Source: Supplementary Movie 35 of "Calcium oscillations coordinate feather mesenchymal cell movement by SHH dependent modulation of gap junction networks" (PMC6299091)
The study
The authors culture pieces of embryonic chicken dorsal skin and film the feather buds in 3D over time, with and without drugs, to study how the mesenchymal cells inside a bud move and what signals affect this.

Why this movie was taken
It is the cell-tracking recording for a bud from Hamburger & Hamilton stage 34 skin treated with 5 µM cyclopamine, which blocks Sonic hedgehog signalling. Nuclei carry histone H2B-GFP (green). Three panels share one clock: top left, the original recording (epithelial and mesenchymal nuclei); top right, the mesenchyme only, after segmentation; bottom left, on grey, tracked mesenchymal nuclei as green dots with their trajectories, whose colours represent time. Z-stacks were taken about every 3 min; the printed clock runs from 00:00:00 to 09:15:53 (h:min:s). Scale bars 50 µm. The vertical direction is the bud's proximal-distal axis; the anterior and posterior sides are not labelled in the frames.

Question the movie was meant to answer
How do mesenchymal cells in the bud move over about 9 h when Sonic hedgehog signalling is blocked, and does movement differ between regions of the bud?

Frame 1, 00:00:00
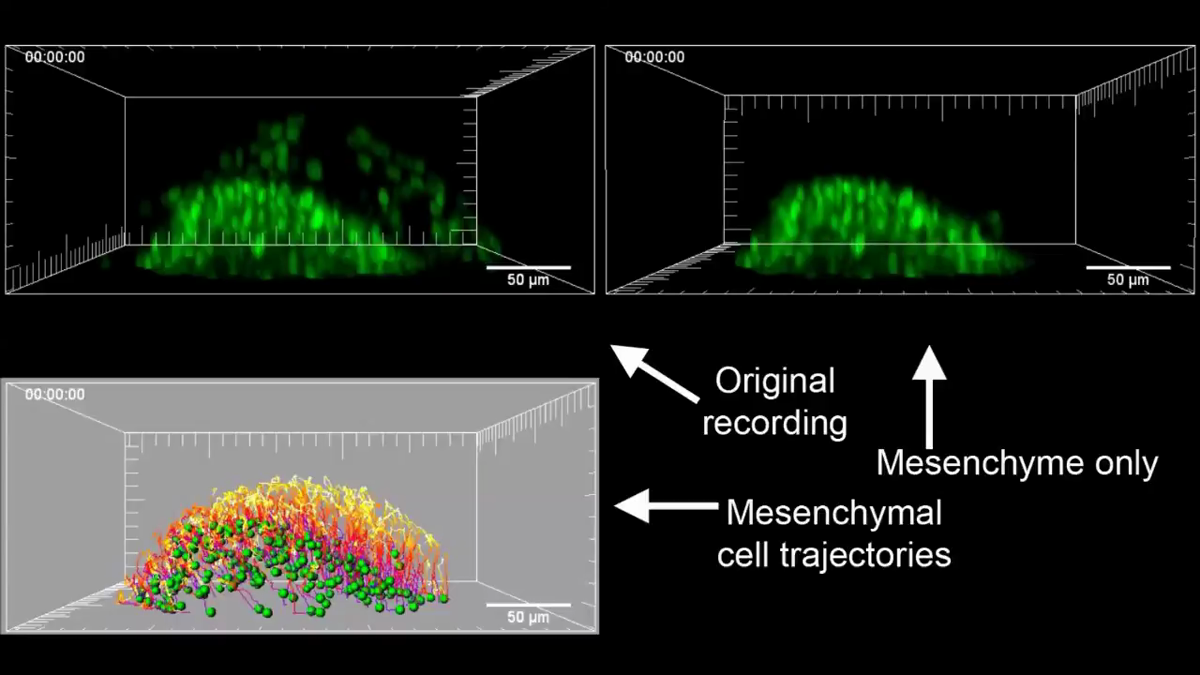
A feather bud is an epithelial sheet wrapped over a core of dermal mesenchyme, and the two layers build the outgrowth by signalling to each other. In chick skin, bud epithelium is known to secrete Sonic hedgehog; receiving cells respond through Smoothened, the protein cyclopamine inhibits. As a bud elongates, its mesenchymal cells normally shift distally, through some mix of active migration, proliferation and tissue expansion. This experiment asks how much of that movement, and its coordination between regions, survives without the signal.

At time zero the bud is a low dome, its mesenchyme roughly 170 µm across and 50–60 µm high. H2B-GFP nuclei pack the core densely, and the mound is lopsided, steep on one flank and tapering on the other. The epithelium appears only as a sparse cap of dimmer nuclei; the dark gap beneath it on the tapering side probably holds unlabelled or weakly labelled cells rather than empty space. Stretching of nuclei along the bud axis may partly reflect poorer depth resolution.

The tracks are already drawn in full, so they preview later movement: most rise distally from their nuclei, suggesting that displacement persists under cyclopamine. Without an untreated bud here, neither slowing nor lost coordination can be judged.

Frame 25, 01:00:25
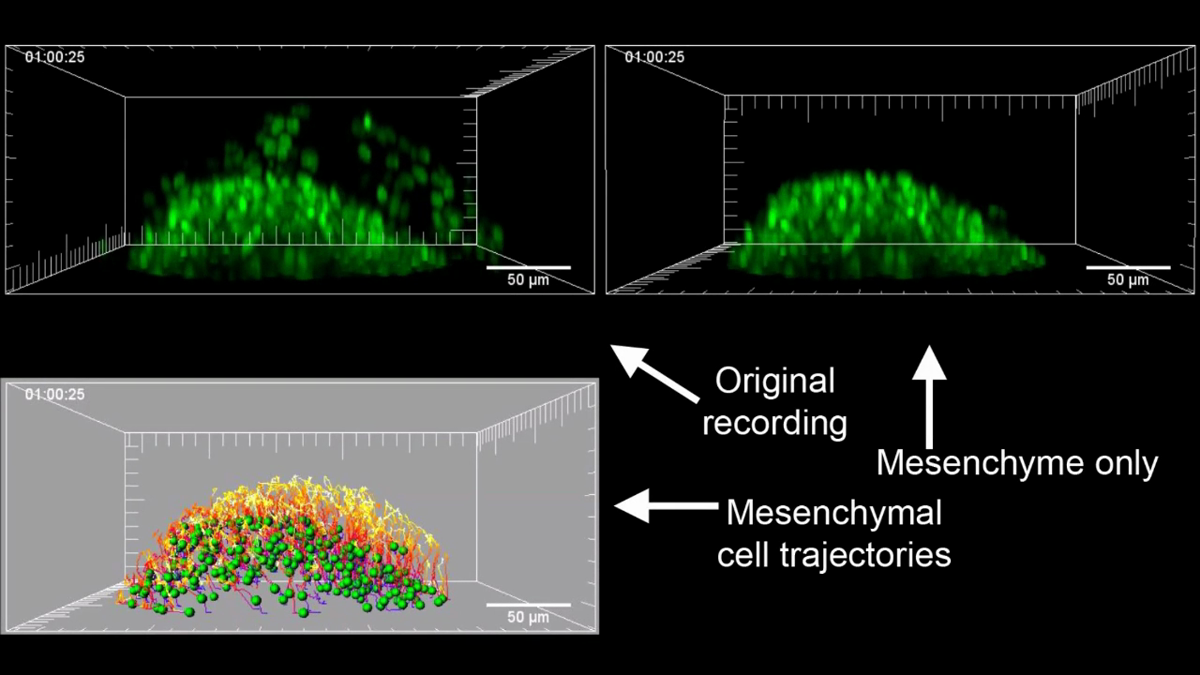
In this first hour under cyclopamine, the mesenchyme moves distally only slightly: its crest rises about 4 µm, a small fraction of the rise drawn in the full tracks. Epithelial nuclei over the crest rise by a similar amount and those on the tapering side by about 5–7 µm, so cap and core probably move largely together. That fits tissue expansion, or drift of the whole explant, as well as active migration, and the crest alone cannot separate them.

The flanks change more. Labelled mesenchyme fills in on the tapering side and its base reaches roughly 12–15 µm farther out, mostly between about 00:24 and 00:44, making the mound less lopsided; cells may be spreading or moving into the imaged volume. Nuclei on the steep flank shift outward by about 3 µm.

A mesenchymal cell on the tapering shoulder very likely divides. Its nucleus brightens strongly up to about 00:56, and by 01:00 two smaller bright bodies lie in its place, about 8 µm apart. H2B-GFP concentrates as chromatin condenses, so this abrupt replacement fits anaphase, and some mesenchymal proliferation evidently continues. The long bright phase beforehand leaves overlapping nuclei as a weaker alternative.

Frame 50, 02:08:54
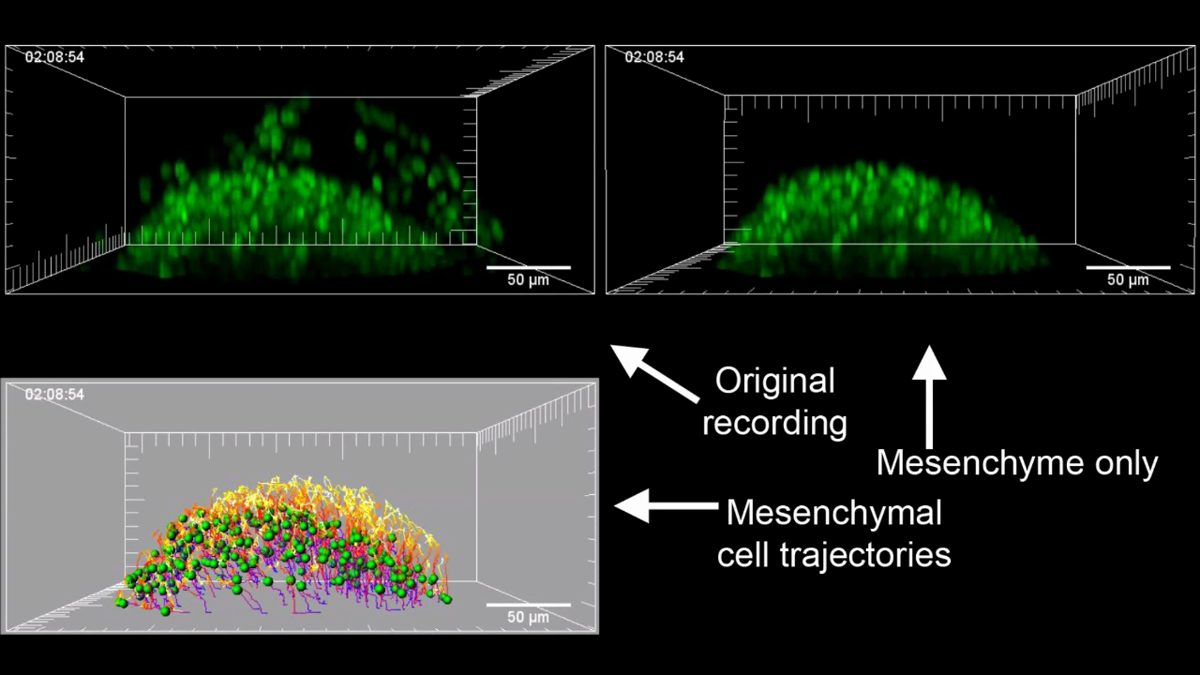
The cyclopamine-treated mesenchyme keeps shifting distally, slightly faster than in the first hour: its crest gains about 5–6 µm. Tracked nuclei through the core and tapering flank have risen off the early segments of their paths, so the movement extends below the crest. The epithelium again rises by a similar amount, so shared expansion or explant drift remains as plausible as active migration.

Drift alone does not explain the steep flank, where mesenchymal nuclei near the base move outward more than upward and the labelled margin advances about 5–6 µm. The bud therefore broadens there as it rises.

The two daughter-like mesenchymal bodies on the tapering shoulder move to about 12 µm apart by 01:04 and dim by about 01:30, as decondensing chromatin would. One epithelial cell on the tapering side also very likely divides: its bright, condensed nucleus at 01:00 is replaced by two neighbouring bright nuclei at 01:12, which separate slightly and dim by about 01:30. So both layers still proliferate to some extent.

The labelled base dims markedly while the upper dome does not, so nuclei leaving the base and poor light penetration probably contribute more than photobleaching.

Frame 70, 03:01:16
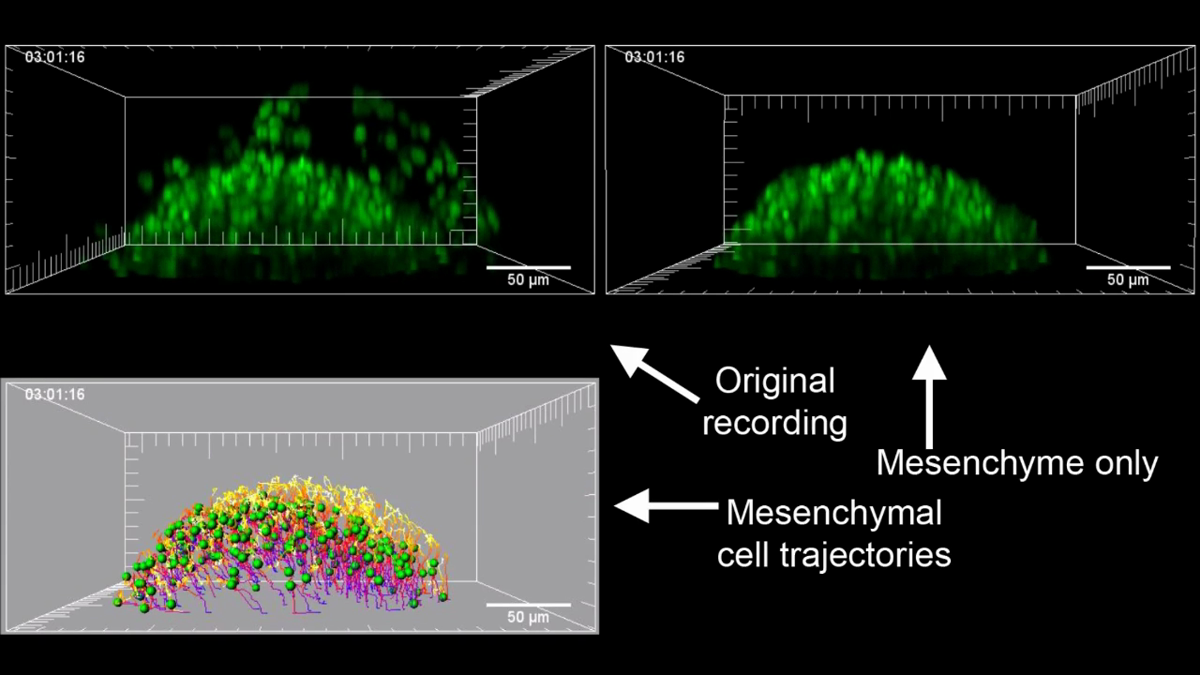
The mesenchyme rises distally under cyclopamine at its fastest so far, about 7–8 µm/h, with its crest gaining another 6–7 µm in under an hour and tracked nuclei moving farther along their paths through the core. Much of this gain comes after about 02:41, when the epithelial nuclei over the crest and tapering side also rise by several micrometres. Such a joint step suits tissue-scale expansion or explant drift better than each mesenchymal cell crawling independently, though migration within the moving tissue remains possible.

Regional directions still differ. Core and tapering-side nuclei rise about 5–7 µm, mainly distally, and the tapering shoulder gains most, becoming blunter while its outer edge hardly advances; the limit of the imaged volume may contribute. Epithelial and mesenchymal nuclei on the steep flank rise only about 2–4 µm, and a few at its base slide outward, so uniform drift cannot be the whole story.

Crest nuclei become brighter by 02:53 while the base keeps fading, so photobleaching alone does not explain the fading; depth and light penetration probably also matter. One especially bright crest nucleus could be mitotic, but no daughters are resolved.

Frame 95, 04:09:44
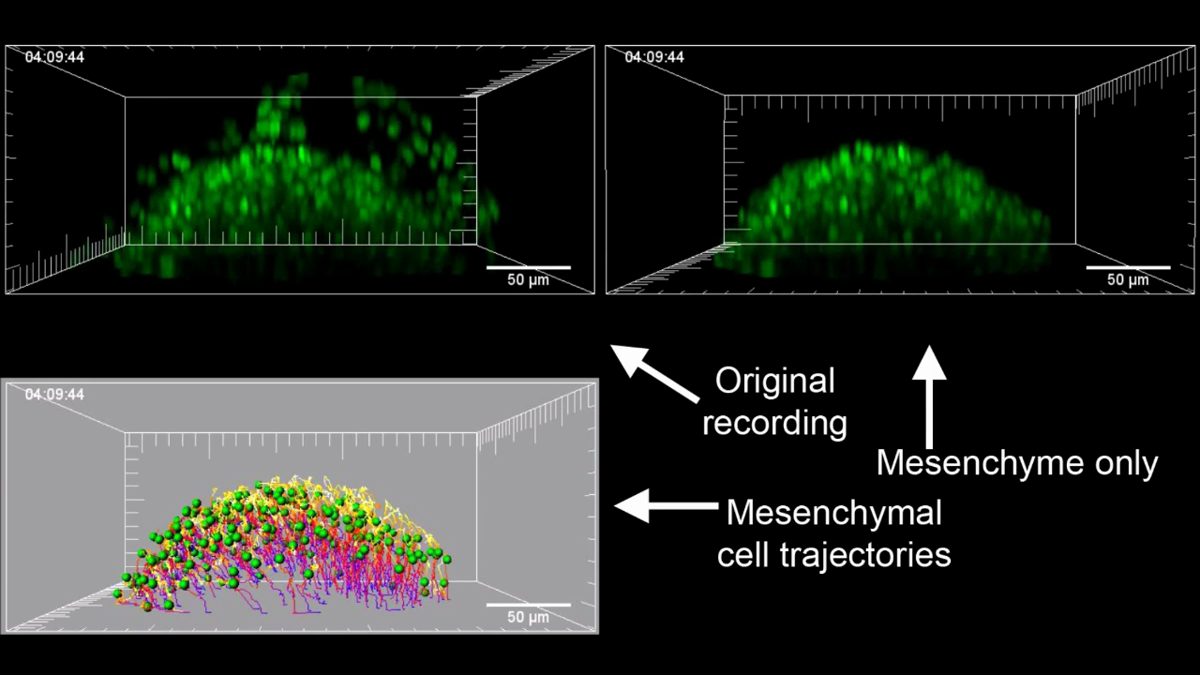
The mesenchyme keeps moving distally as a cohesive mass four hours into the recording, but more slowly than in the previous hour: its crest gains another 5 µm or so in 68 minutes, about 5 µm/h. The bright crest nuclei largely keep their neighbours as they rise, and the epithelial nuclei above them climb slightly less, about 4 µm. Ordered neighbours favour tissue-scale expansion or explant drift over cells crawling independently, though collective migration would look similar. By about 04:00 the highest epithelium looks cut flat by the top of the imaged volume, so only nuclei below that limit show the cover's movement.

Some relative movement occurs within that mass. One crest nucleus projects a few micrometres beyond its neighbours at about 03:37–03:45, then they come level as they rise and it settles back slightly. This may be local rearrangement, but the shift is near what segmentation can resolve.

Regions now differ clearly in amount of movement, and both layers show it. Core and tapering-side nuclei rise about 5–6 µm, while mesenchyme and epithelium on the steep flank rise only about 1–2 µm and its earlier outward advance has stopped. Whether blocked Shh signalling causes this difference cannot be told without an untreated bud.

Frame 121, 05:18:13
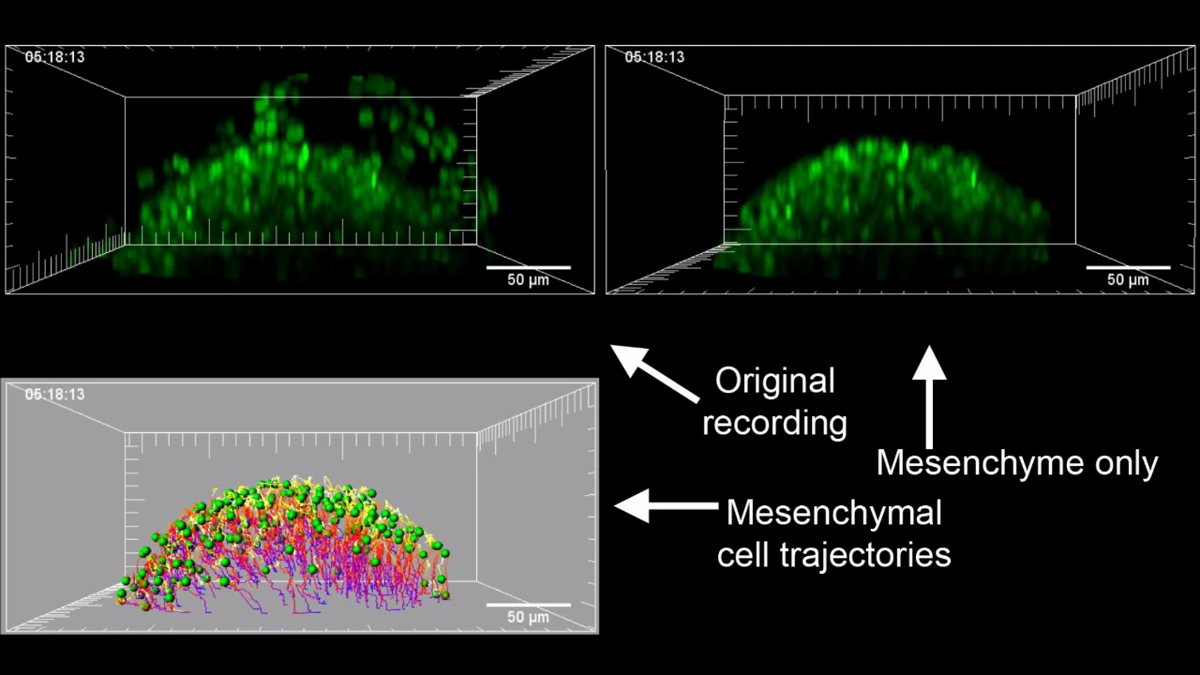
The bud now moves unevenly: the crest nearly stalls, the tapering flank still rises, and the steep flank begins to sink back. The mesenchymal crest gains only about 2–3 µm, nearly all before about 04:54, and the epithelial nuclei just above it scarcely climb. Nuclei of both layers on the tapering side rise roughly 4–6 µm, so that shoulder fills out and the dome becomes more symmetrical. On the steep flank the mesenchyme stops rising, its shoulder lowers by several micrometres, and epithelial nuclei there move about 2 µm back toward the base. This opposite movement rules out uniform drift. It would fit regional expansion, or a slight tilt of the whole bud toward the steep side, which needs no local cell movement.

Tracked nuclei now crowd toward the distal surface, leaving bare tracks below. Dark gaps also open in the core, although bleaching and poor light penetration could exaggerate this loss of H2B-GFP signal.

A tapering-shoulder nucleus brightens after about 05:06, possibly as its chromatin condenses for mitosis, but no daughters appear yet. The bright crest nucleus stays intense throughout, which weakens the earlier suggestion of mitosis and favours strong reporter expression or overlapping nuclei.

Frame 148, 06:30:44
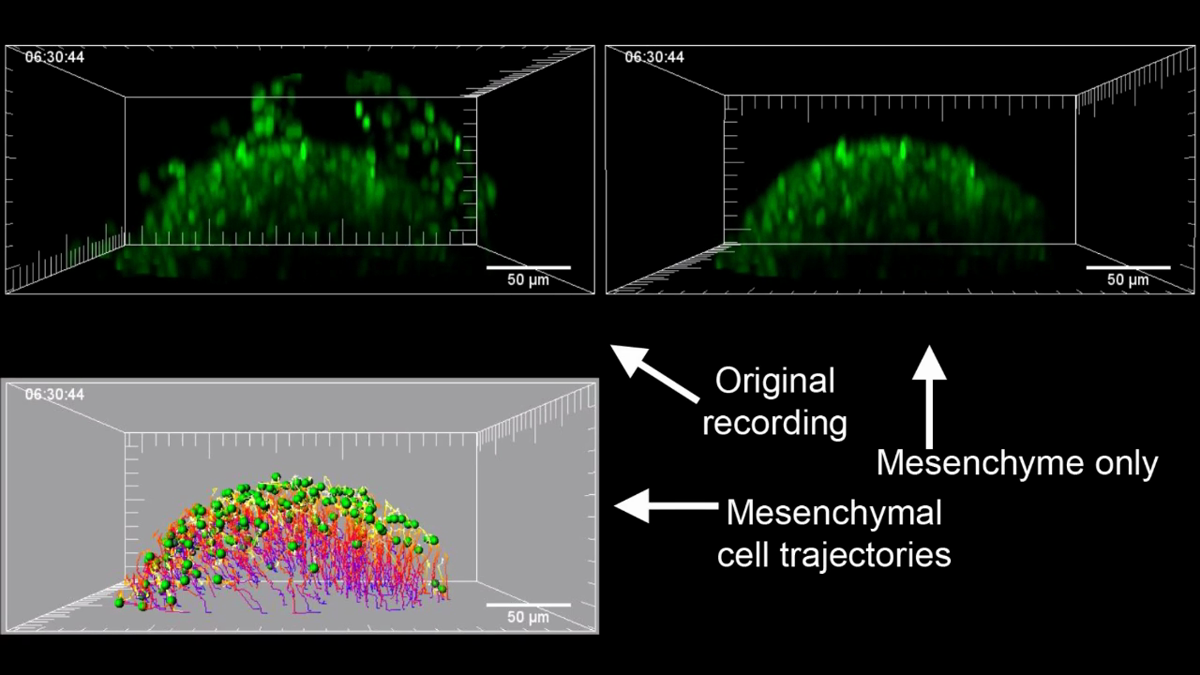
The mesenchyme has almost stopped advancing distally at the crest, which gains no more than about 2 µm in over an hour, and epithelial nuclei just above it gain only about 1 µm. This pause does not extend to the flanks, which move in opposite directions. On the tapering side both layers rise another 2–3 µm, while on the steep flank epithelial nuclei sink about 3 µm and nearby mesenchymal nuclei sink or draw inward by 1–3 µm. The epithelial cap also shifts about 2 µm toward the steep side. The pattern suits the bud tilting as one body toward its steep flank, by growth on the tapering side or by the explant settling, better than a tissue-wide stop. Cyclopamine cannot be blamed without a control.

Epithelial cells continue to divide. On the tapering side, one nucleus brightens by 06:06, consistent with condensing chromatin, and by 06:30 has been replaced by two compact bright bodies several micrometres apart, very likely separating daughters. A second epithelial nucleus farther down that side also becomes compact and bright, but remains single.

The tapering-shoulder mesenchymal nucleus dims and brightens again without resolving daughters, so its suspected mitosis now looks less likely.

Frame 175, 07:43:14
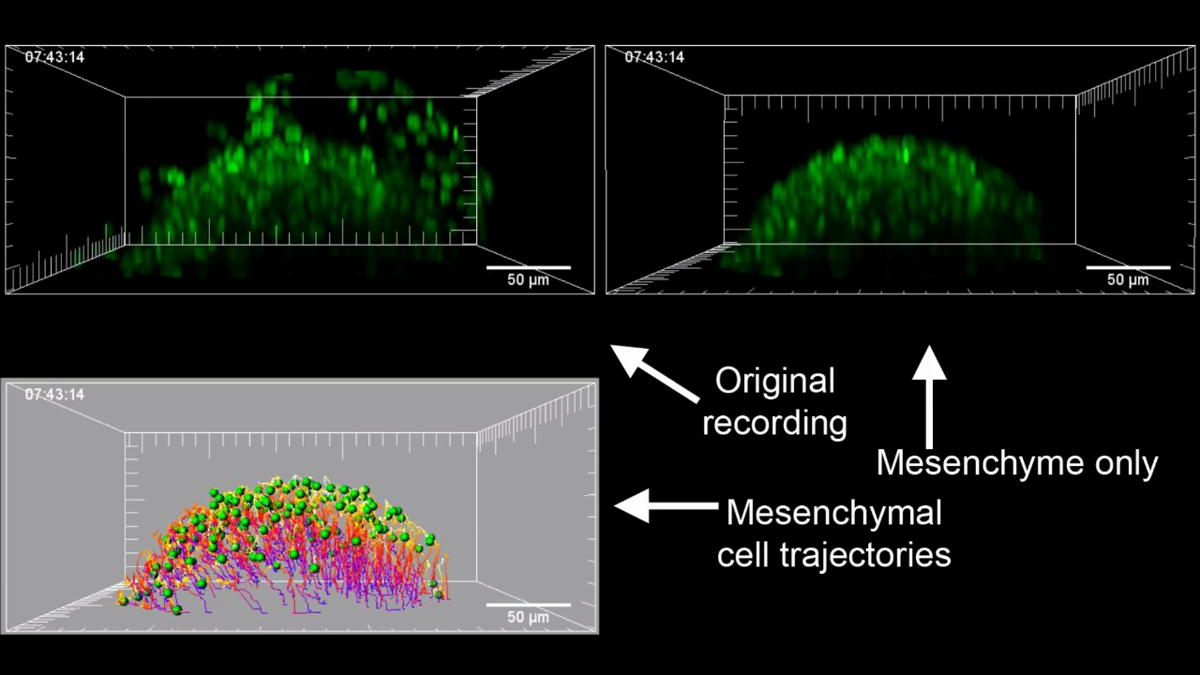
The mesenchymal crest stays almost stalled, gaining 1–2 µm at most, but the bud continues to tilt toward its steep flank. Epithelial nuclei on that flank sink another 5 µm or so, the mesenchyme beneath them sinks about 2–5 µm, and both layers on the tapering side rise about 1–2 µm. Nuclei in the epithelial cap shift about 2 µm toward the steep side, as expected if cover and core turn together by a couple of degrees.

The labelled steep shoulder also draws inward by about 5 µm, partly reversing the earlier broadening. Tracked mesenchymal nuclei there move inward by only 1–2 µm, and several of the outermost tracks simply end, so track loss and fading H2B-GFP explain part of the narrowing. Compaction toward the bud axis remains possible, but tilting lowers this flank without it. Unequal growth of the two sides or tipping of the explant on its support could each drive the tilt.

The paired epithelial bodies on the tapering side dim after 06:42, as expected if daughter chromatin is decondensing. The compact bright epithelial nucleus farther down stays single for over an hour, so ordinary mitosis looks less likely; a mitotic delay, dying cell or strong reporter expression remains possible.

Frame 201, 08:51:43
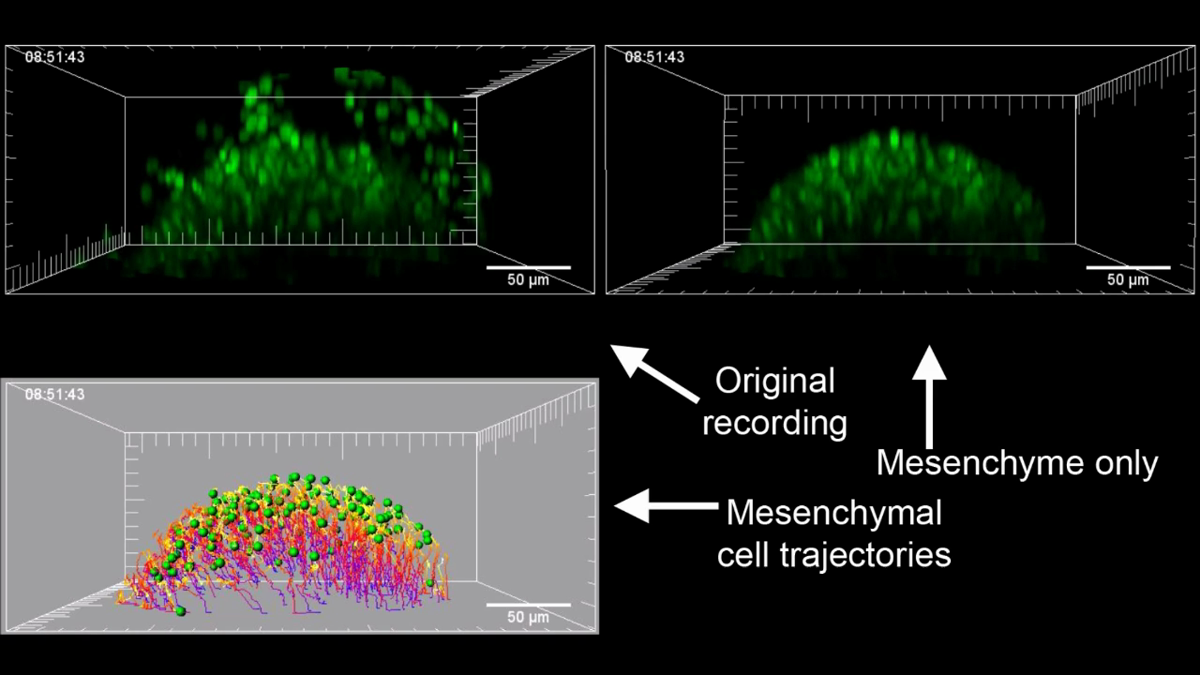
A small group of mesenchymal nuclei on the tapering side of the crest advances distally by about 3–4 µm, and one of them pushes up beside an epithelial nucleus after about 08:30. The crest outline rises here, but nuclei at the crest's steep side gain only about 1 µm. The renewed advance is therefore local rather than a restart of the whole mesenchyme, and may be partly rearrangement under the cover.

The bud's lean continues weakly. On the tapering flank mesenchyme and epithelium rise about 2–3 µm, the steep-flank mesenchyme sinks another 1–2 µm, and epithelial cap nuclei shift 2–3 µm toward the steep side.

The outermost basal nucleus on the steep flank stays in place until about 08:30, then its tracked position disappears, so part of the apparent narrowing there is probably track loss rather than convergence. Weakening H2B-GFP signal at depth would make such losses more likely.

A mesenchymal nucleus on the steep side of the crest shines strongly from about 08:03 to 08:30, then fades without resolved daughters. Bright nuclei appear over the steep shoulder by 08:43 but not in the segmented mesenchyme, so they are probably epithelial; division is possible but unproven.

